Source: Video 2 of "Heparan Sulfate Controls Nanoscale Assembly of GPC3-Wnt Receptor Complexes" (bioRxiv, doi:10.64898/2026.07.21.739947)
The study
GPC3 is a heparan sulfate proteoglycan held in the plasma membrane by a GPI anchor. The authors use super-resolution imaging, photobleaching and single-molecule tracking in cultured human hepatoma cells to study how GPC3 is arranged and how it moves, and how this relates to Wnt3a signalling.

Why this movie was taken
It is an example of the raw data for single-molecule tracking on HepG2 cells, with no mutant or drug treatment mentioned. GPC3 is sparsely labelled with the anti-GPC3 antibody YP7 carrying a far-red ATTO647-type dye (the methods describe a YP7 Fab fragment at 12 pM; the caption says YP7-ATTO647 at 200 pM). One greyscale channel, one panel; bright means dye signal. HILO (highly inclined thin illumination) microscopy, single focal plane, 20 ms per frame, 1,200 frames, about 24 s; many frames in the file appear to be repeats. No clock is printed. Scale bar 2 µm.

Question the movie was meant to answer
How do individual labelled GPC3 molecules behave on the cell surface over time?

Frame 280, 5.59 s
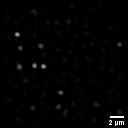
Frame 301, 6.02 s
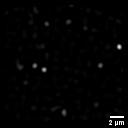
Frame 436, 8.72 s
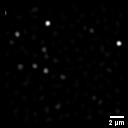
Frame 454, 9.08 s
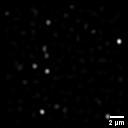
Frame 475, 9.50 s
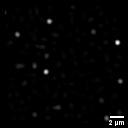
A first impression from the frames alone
One GPC3 track stays on a single oblique line for 20 s, and its 'new' site after 20.5 s lies on the same line. Frames: read by eye from the contact sheets, the top molecule moves between a lower-left end (about 6.0-8.7, 10.59, 13.01, 15.08 and 17.62 s) and an upper-right position (about 4.1-5.5, 9.5, 10.97 and 16.1-17.1 s). After the loss near 20.5 s, the signal returns further along the same direction (21.25-24.00 s). The whole path is about 1.4 µm long, while scatter across it is roughly 0.1 µm, near what eye-reading can resolve. The notes recorded separate shifts and left open whether the late signal was a different molecule. Inference: a shared line makes one molecule on a linear guide more likely. Candidates are a membrane fold, a retraction fibre or filopodium under the cell, or a slot between cortex-anchored fences. Established: a GPI-anchored protein has no cytoplasmic tail, so a direct link to cortical filaments is not expected and guidance would have to come from membrane shape, obstacles or a transmembrane partner.

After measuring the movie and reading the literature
Cell-surface GPC3 diffuses along a narrow straight strip
On one living liver cancer cell, a labelled GPC3 spot diffused back and forth for 17 seconds along a strip about 1 µm long and roughly 100 nm wide; what the strip is was not seen, and whether the signal that reappeared further along was the same molecule cannot be told.

First, what could not be tested. Video 2 has one channel, so no image of membrane, actin or total GPC3 lies under this track, and the nature of the strip is inferred. The claim rests on one strip in one cell. That the early and late signals are one molecule is not shown.

What is seen is strong. GPC3 is held only by a lipid anchor, yet from 3.6 to 20.4 s this spot spread 0.235 µm (SD) along a 58-degree axis and 0.061 µm across it. Along the axis its mean squared displacement rose tenfold, to 0.115 µm²; across, it stayed at or below 0.0064. Elongation alone would not suffice, since about one free walk in twenty matches it; the ratio at 0.32 s, 8.9, was never approached by isotropic simulations (maximum 2.4). An axis fitted to one half of the track predicted the other half, both ways. Drift and merged blinking dyes are excluded.

The motion is passive: it saturates, and successive displacements are anticorrelated. Allowing for fitting error, the strip is some 80-125 nm wide (inference).

Candidate structures exist in the source paper. Video 3 shows GPC3 rods about 1.5-1.7 µm long in early frames. MINFLUX Fig. 2F shows strips of wild-type GPC3 about 1 µm long, not seen in the one field without heparan sulfate. Both are Hep3B cells. A thin protrusion or fold is our best guess (60%); a strip-shaped assembly or a cortical slot on flat membrane is not excluded. Counts speak against generality: 4 of 19 tracks in Video 2, including this pair, but only 1 of 55 in Video 4, were strongly linear. A spot on a visible protrusion in Video 4 was only weakly so.

After 0.4 s of near darkness a bright spot appeared 0.7 µm further on, 0.07 µm off the earlier axis and on a 72-degree axis of its own. One molecule would need a jump of 0.2-2.8% probability; a random nearby spot would align 14% of the time; but no bright off-axis spot was seen nearby before, and never two on the strip at once. We lean slightly to two molecules.

In the material examined the paper does not report one-axis motion. Diffusion of a single membrane protein on filopodia is known (PMC6872175). What remains new is a measured one-dimensional track of a lipid-anchored proteoglycan, and a hint that its strips are diffusion lanes.

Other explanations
1. Chance elongation of an isotropic walk: variance ratio alone p ~0.05, but MSD ratio 8.9 against simulated maximum 2.4, held up in both halves. Under 1%.

2. Drift or vibration: excluded by the fixed spot and by neighbours aligned near -60 deg. Under 1%.

3. Two fixed blinking dyes: positions continuous, width constant. Under 3%.

4. Slot between cortical fences, or actin/cholesterol templating on flat membrane: not excluded. About 15%.

5. Strip-shaped GPC3 assembly or E-cadherin-rich adhesion line on flat membrane: consistent with Fig. 2F and 5E; not excluded. About 20%; cannot be separated from the best guess here.

6. Vesicle or motor transport along a filament: no directed runs, anticorrelated displacements. About 3%.

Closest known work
Nearest, PMC6872175 (opened): quantum-dot-tagged dopamine transporter diffuses on filopodia and is retained in protrusions and edges; median D in filopodia 0.042 µm²/s, 66 tracks. Same: single membrane protein on a thin structure. Differs: transmembrane protein, protrusion seen. Left as new: a lipid-anchored proteoglycan, with measured across-axis width, in 1 cell.

PMC13113970 (opened): GPI-anchored probes form actin- and cholesterol-dependent fibre patterns; D ~0.31 µm²/s, little changed. Differs: ensemble; no one-axis motion.

PMC11217499 (opened): membrane topography makes CD59 look clustered. Differs: clustering, not tracks.

PMC5077179 (opened): single myosin-10 moving directedly along filopodia. Differs: motor-driven.

Seen only in search results: PMC6325064, PMC5500227, PMC5691105. A glypican-3 tracking search returned only the source preprint as directly relevant.

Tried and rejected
Variance ratio as sole test: about 5% of free walks match it. 'Across MSD is perfectly flat': withdrawn; it rises from 0.0040 to 0.0064 µm² (amplitude above 60) and from 0.0058 to 0.0074 using all fits, still about 15 times below the along value. Matched disc null by itself: 12 of 19 Video 2 tracks reach p <= 0.005, including broad dim blobs, so too permissive; ratio >= 4 used as well. Late signal as independent proof of a shared line: weakened, 14% by chance for a random nearby spot. Tracks near the Video 4 image border: set aside. Brightness as depth along the line: correlation only -0.18 early, none late. Video 4 protrusion as positive control: bleed-through and weak ratio. D along is 0.13; 0.06 in a check is the average of both axes.

